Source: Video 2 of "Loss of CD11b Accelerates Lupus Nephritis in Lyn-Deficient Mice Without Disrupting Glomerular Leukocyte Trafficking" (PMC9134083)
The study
The authors cross Lyn-/- mice, which spontaneously develop lupus-like disease, with mice lacking the leukocyte integrin CD11b (Itgam-/-), and test how CD11b loss affects disease and leukocyte trafficking to the kidney.

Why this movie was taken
It shows intravital multiphoton imaging of superficial glomeruli in the exteriorised kidney of anaesthetised 24-week-old mice. Antibodies were injected i.v. just before imaging: anti-CD31 (AF594) marks the glomerular microvasculature and anti-Ly6C (AF405) marks monocytes. Colours are not stated; red is probably CD31 and cyan probably Ly6C, and tissue autofluorescence may also appear. In the frames seen, the left panel is Lyn-/- and the right Lyn-/-Itgam-/-; other genotypes may appear elsewhere. Images were taken every 30 s for 30 min, as z-stacks of about 100 µm. Clocks are printed in each panel but differ between panels and may restart. Scale bars appear to read 20 µm (left) and 30 µm (right).

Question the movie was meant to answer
Do Ly6C+ monocytes adhere in glomerular capillaries, how long do they stay, and does this differ between genotypes?

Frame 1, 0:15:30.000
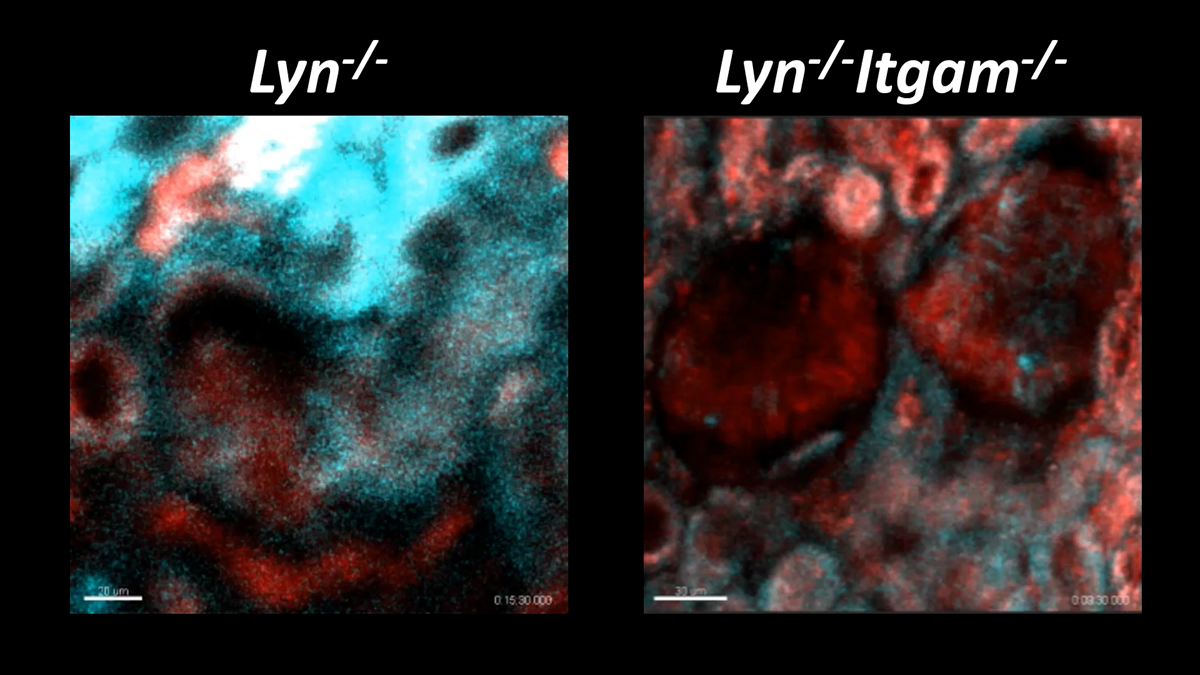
Blood-borne monocytes are being sampled as they pass through glomeruli, the capillary tufts that filter plasma into the urinary space of Bowman's capsule. Monocytes normally patrol these capillaries, arresting or crawling on endothelium for about 17 min on average in uninflamed mouse glomeruli [PMC10909409]. Without Lyn, inhibitory signalling in B cells and myeloid cells fails; autoantibodies and glomerular immune complexes follow, and inflamed endothelium can hold leukocytes longer. CD11b pairs with CD18 to form Mac-1, which binds ICAM-1 and complement fragments, so its loss might shorten monocyte retention, or alter it in other ways if Mac-1 also restrains inflammation.

The Lyn-/- glomerulus shows weak CD31 signal in its tuft, partly bordered by dark urinary space, with diffuse signal in the probable Ly6C channel. No discrete monocyte can be identified there, and the intense sheet beside the tuft is too broad for cells and is probably autofluorescence or collagen. In Lyn-/-Itgam-/-, two rounded tufts carry CD31 signal; one contains a compact Ly6C-positive spot of roughly monocyte size, the other a smaller one. These are candidate monocytes within capillaries, but one frame cannot tell adhesion from transit. The panels' clocks differ (15:30 and 9:30), so dwell times must be followed separately within each.

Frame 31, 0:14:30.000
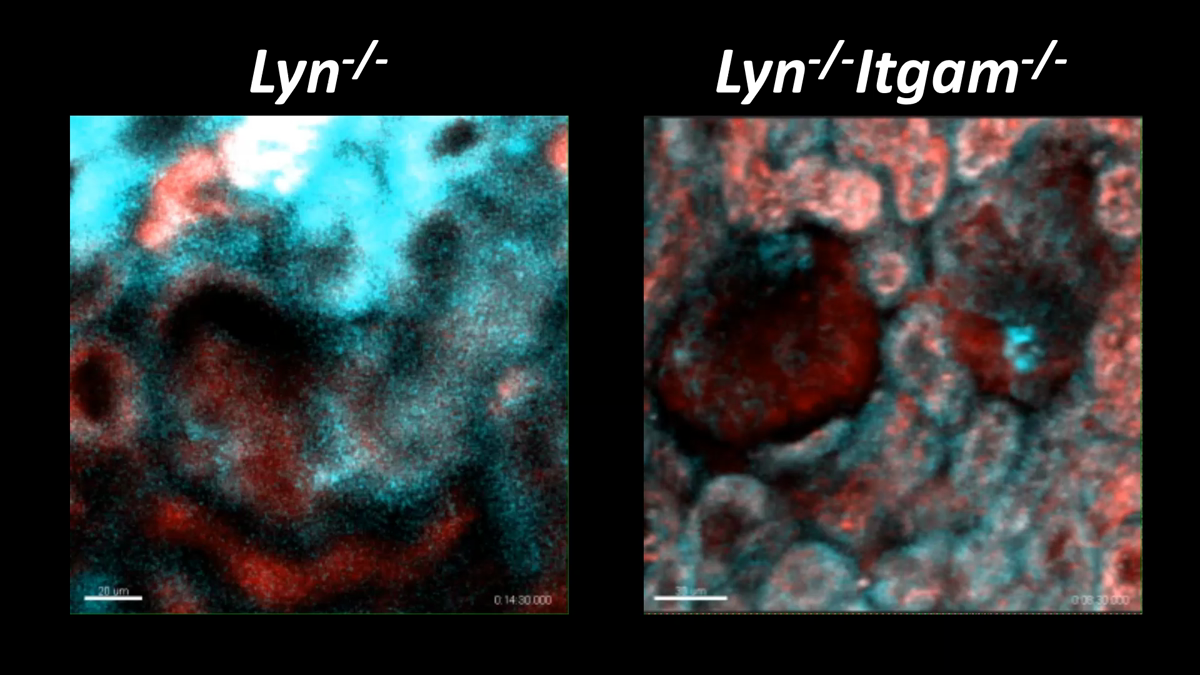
Ly6C-positive cells probably remain held in one Lyn-/-Itgam-/- tuft, since the compact spot keeps its site near the tuft edge at 9:30, 9:00 and 8:30 on the right clock. That persistence favours adhesion over free transit, which would clear a capillary loop in seconds, although successive cells pausing at one site could look similar. A second signal about 10 µm deeper in the tuft is dim at 9:00 and bright at 8:30, making a lobed patch about 20 µm long, enough for two adjoining monocytes or one spread cell. This need not be recruitment: the tuft's cross-section shrinks and new tubule profiles appear around it, so a different depth is being viewed. The same shift could explain the neighbouring tuft losing its small spot and gaining a diffuse patch near its margin.

The Lyn-/- tuft changes little and resolves no definite monocyte, but a weak Ly6C-positive streak starts to show in a loop at its margin.

Both clocks run backward in 30 s steps, so arrivals and departures cannot be ordered from playback.

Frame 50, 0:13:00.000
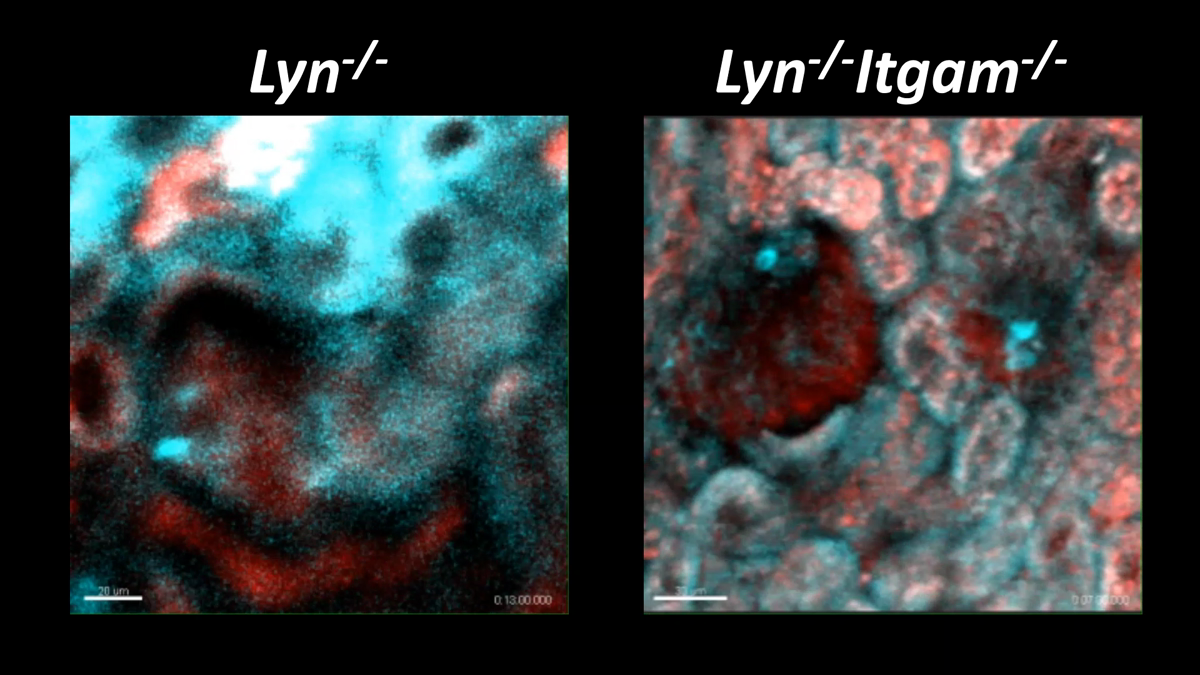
The Lyn-/- glomerulus now shows its first convincing monocyte: a compact Ly6C-positive cell, about 12 by 7 µm, at the tuft margin, probably in a peripheral capillary loop. Only a thin streak marks that loop at 14:30 and 14:00; the cell is distinct by 13:30 and still there at 13:00, joined by a fainter spot about 19 µm away. Lasting 30 s suggests it is held by endothelium rather than carried by flow. Between 13:30 and 13:00 its centre shifts about 5 µm and its long axis turns while the tissue moves less than 1 µm, so the cell is probably creeping or changing shape on the endothelium. If the descending clock is true time, the fading to a streak is a departure rather than an arrival.

In Lyn-/-Itgam-/-, the lobed patch holds its position for another 90 s and looks more like two adjoining cells, strengthening the case for adhesion. The neighbouring tuft's diffuse patch gives way to one compact cell at 8:00, which changes outline and moves about 5 µm by 7:00 while the surrounding tissue stays almost still, as a crawling monocyte would. Some retention therefore seems possible without CD11b, probably through other adhesion molecules such as LFA-1 or VLA-4, though these few cells cannot compare dwell times between genotypes.

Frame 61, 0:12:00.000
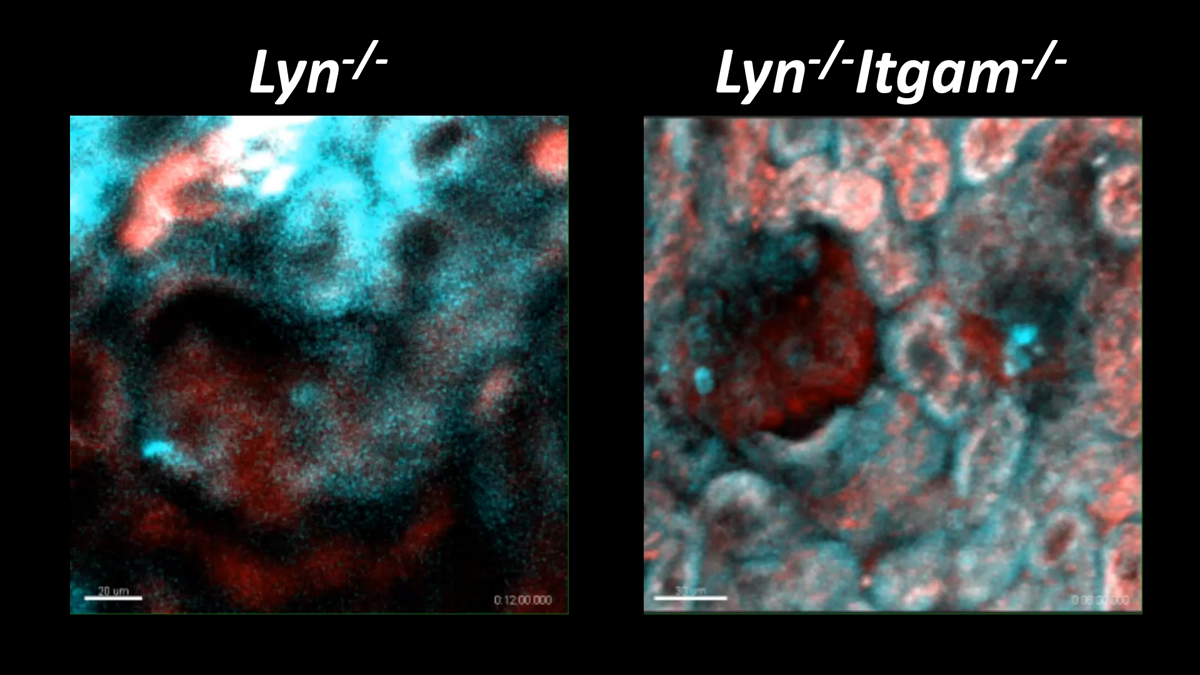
Endothelium in the Lyn-/- glomerulus is still holding its marginal monocyte: the compact Ly6C-positive cell persists through 12:00, now spanning at least 90 s. Its shift since 13:00 is mostly tissue drift, leaving about 2 µm of its own, so the creeping between 13:30 and 13:00 does not continue and the cell looks nearly arrested. Its faint companion is lost by 12:30, and another weak spot becomes clearer deeper in the tuft, perhaps a second monocyte or a focal change.

In Lyn-/-Itgam-/-, retention differs between sites. The two adjoining cells in the smaller tuft stay put, again favouring adhesion without CD11b. In the larger tuft, the cell near one pole remains at 6:30 but is missing at 6:00, a stay of at least 1.5 min and less than 2.5 min; at 6:00 another occupies the opposite margin, over 50 µm away. That is too far for crawling in 30 s, so these are probably separate cells. Nearby tubules barely change, favouring real turnover over refocusing, but the descending clocks leave arrival and departure unordered.

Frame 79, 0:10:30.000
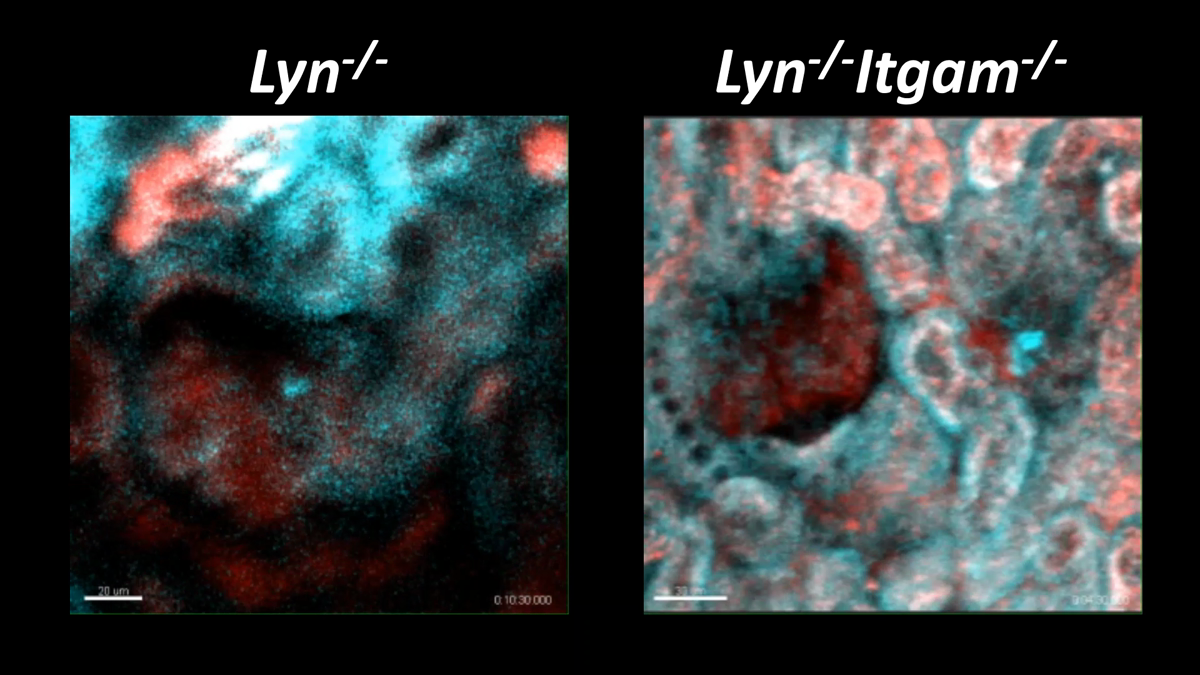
Endothelium in the Lyn-/- glomerulus holds monocytes for minutes and then exchanges them. The marginal Ly6C-positive cell is present at 11:30 but missing at 11:00, while the surrounding tuft barely changes apart from sliding a few micrometres, so real turnover is more likely than refocusing. It is distinct from 13:30 to 11:30, a stay of at least 2 min, or about 3 min if the streak seen in its loop at 14:30 and 14:00 is the same cell; unlike arrival and departure, that duration holds whichever way the clock runs. The weak spot deeper in the tuft sharpens into a compact cell and stays in place through 10:30, supporting a second retained monocyte, probably better focused now.

In Lyn-/-Itgam-/-, stays again differ by site. The larger tuft's marginal cell, seen only at 6:00, is absent at 5:30, consistent with brief tethering. The smaller tuft's Ly6C-positive pair persists to 4:30, about 4.5 min since both were first visible at 9:00, so CD11b is not essential for prolonged retention there. Their changed outline at 4:30 accompanies altered tubule profiles and newly visible dark round profiles, probably unlabelled nuclei, so a depth shift is likelier than cell spreading.

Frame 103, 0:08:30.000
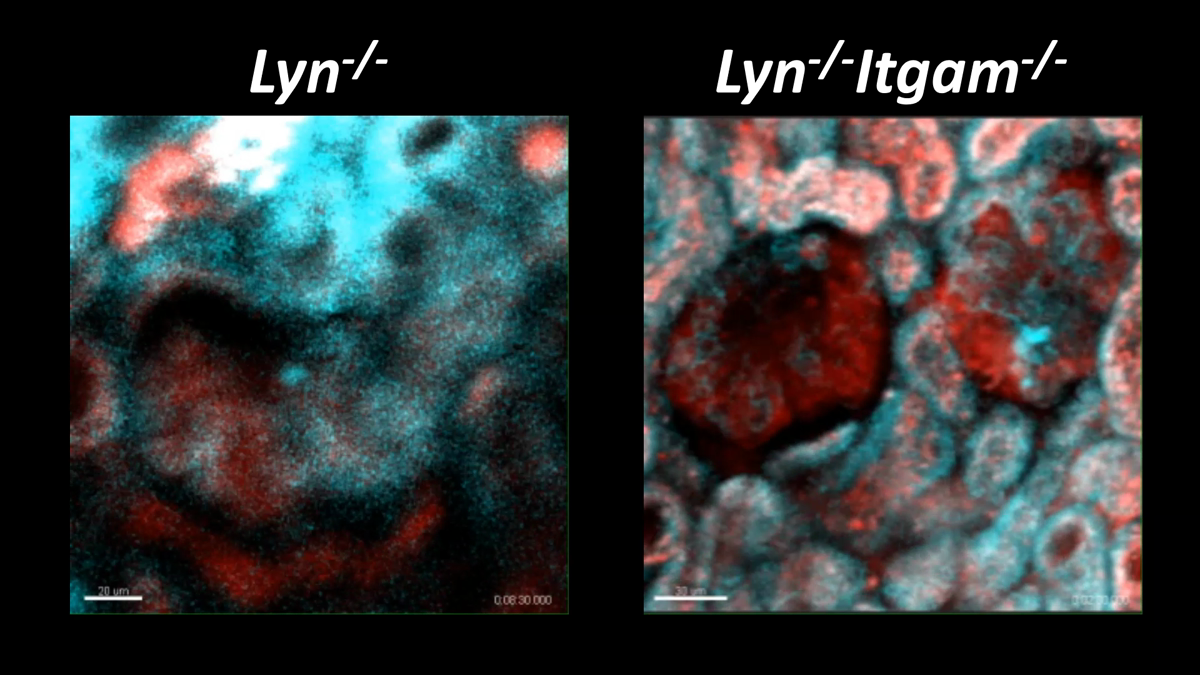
Monocytes stay lodged in both glomeruli, and no clear arrival or departure occurs. In Lyn-/-, the Ly6C-positive cell deep in the tuft persists through 8:30, about 3.5 min after it first became clear. It looks slightly rounder at the end but no dimmer, and moves about 3 µm more than the surrounding tissue in the last 30 s, so a slight crawl is possible, though a depth change could do the same. A second, fainter spot about 25 µm away shows only at 10:00, too brief to call retention.

In Lyn-/-Itgam-/-, the Ly6C-positive pair keeps its place beside the same CD31-rich lobe to 2:30, about 6.5 min since 9:00. Such immobility fits firm CD11b-independent adhesion, though mechanical trapping or a clump of antibody-labelled material could look alike. Its tuft now opens into broad capillary lobes as surrounding tubule profiles change: a different depth, not vascular dilation. This places the pair within the tuft and shows that my "smaller tuft" partly reflected a shallow section. The neighbouring tuft shows no discrete monocyte despite its wide cross-section, so retention remains uneven.

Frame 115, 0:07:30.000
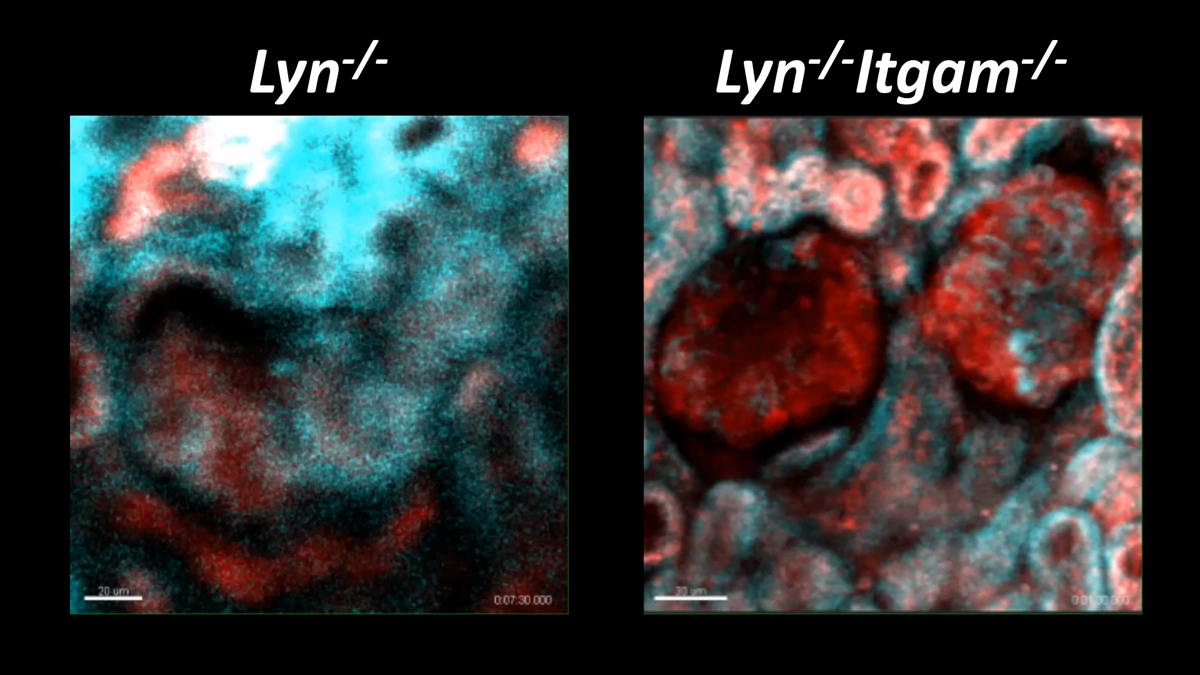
Endothelium in the Lyn-/- glomerulus keeps its monocyte arrested deep in the tuft: the Ly6C-positive cell persists to 7:30, about 4.5 min after it became clear. It dims and looks flatter, but nearly all of its roughly 4 µm displacement since 8:30 is shared with the surrounding tissue, leaving about 1 µm of its own. The cell is therefore not crawling now, and its dimming probably reflects a small depth change.

In Lyn-/-Itgam-/-, the upper member of the Ly6C-positive pair keeps its site to 1:30, about 7.5 min since 9:00, while dimming. The lower member's own site loses its signal by 2:00, as a rounder spot sharpens about 8 µm nearer the tuft edge, roughly 18 µm from the upper cell. That spot could be the lower cell displaced, another cell, or a wall profile brought into view by refocusing. The tuft meanwhile becomes a rounded section edged by urinary space and nearby tubules fade, so refocusing, not higher CD31 or detachment, probably explains most of these changes. The neighbouring tuft still shows no discrete monocyte.

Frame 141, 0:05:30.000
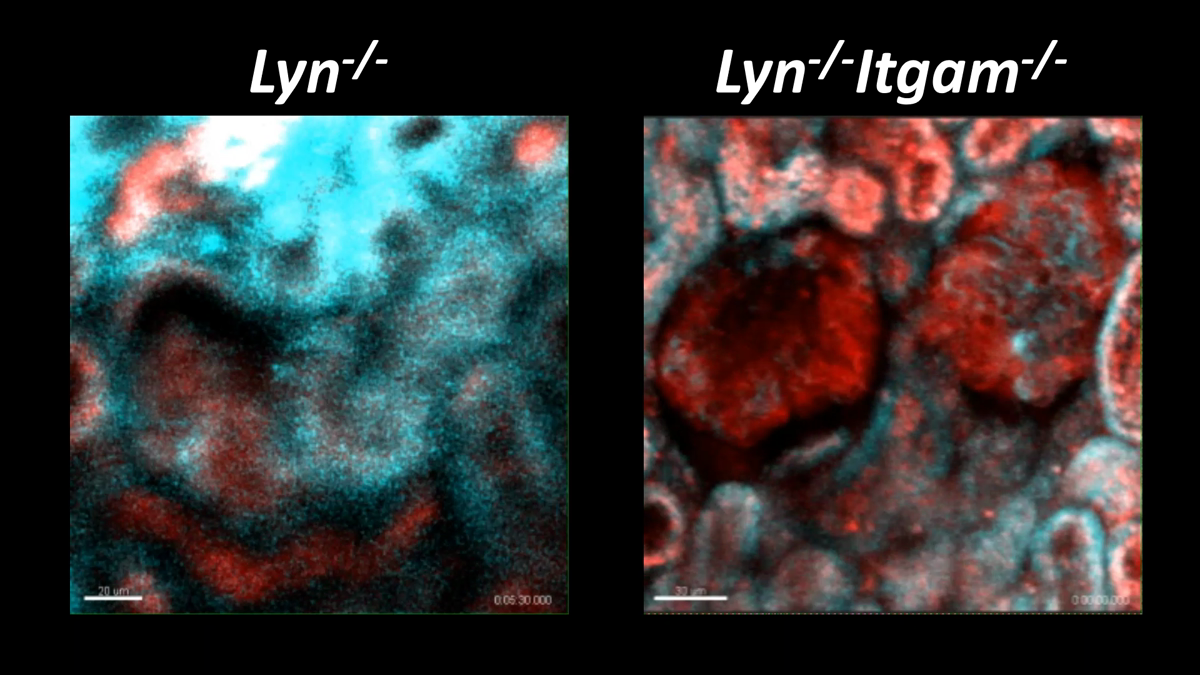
Endothelium in the Lyn-/-Itgam-/- tuft keeps Ly6C-positive signal at the upper cell's site until the right clock reaches 0:00, roughly 9 min after it was first visible at 9:00. It dims at 1:00 and 0:30, then brightens again in the same place, while the spot nearer the tuft edge does the reverse. Bowman's space and nearby tubules also change and partly recover, so the focal plane is moving between depths and the upper cell probably never left. The edge spot sharpens into a pale ring. A dim ring already lay near that place at 9:00, and a similar, weaker one appears at the opposite pole, so it is more likely a capillary or epithelial profile than the lower monocyte, whose own site stays empty in these sections.

The Lyn-/- glomerulus still holds its deep cell at 5:30, faint but compact and within about 1 µm of its 7:30 place, so the monocyte has now been arrested there for about 6.5 min. The pale patch in another lobe brightens slightly at 5:30; it has kept the same place and broad outline for minutes and looks like part of the tuft rather than a new monocyte.

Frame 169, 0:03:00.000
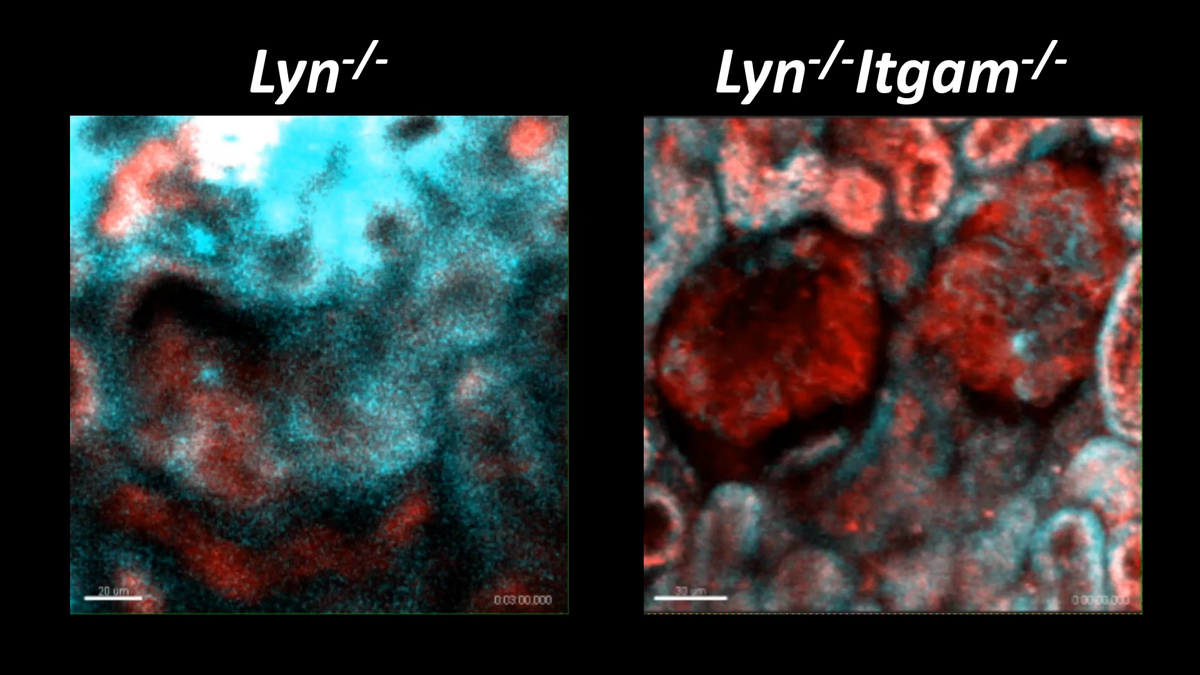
A monocyte in the Lyn-/- glomerulus is probably moving between capillary loops. The deep cell, still at its site at 5:30, is gone from it at 5:00. A dim Ly6C-positive spot then appears about 9 µm away at 5:00, another about 7 µm further on at 4:30, and a bright compact cell, about 6 µm across, lies 7 µm beyond that at 4:00, in a CD31-positive lobe near Bowman's space. The old site stays empty, so one cell crossing about 21 µm in 90 s is the simplest reading. That is about 15 µm/min, somewhat faster than the roughly 9 µm/min reported for patrolling monocytes in the kidney cortex [PMC5742122] but far slower than blood flow. The link is weakest at 5:00, where the signal is faintest, so one cell going out of focus as another comes in is still possible. From 4:00 to 3:00 the cell shifts only about 4 µm relative to the tissue, slower but probably still crawling.

A Ly6C-positive spot seen only at 4:30 beside a vessel outside the tuft fits brief transit. The pale patch in the lower lobe stays where it was.

The Lyn-/-Itgam-/- image is frozen at 0:00, so its unchanged signal adds no retention time.

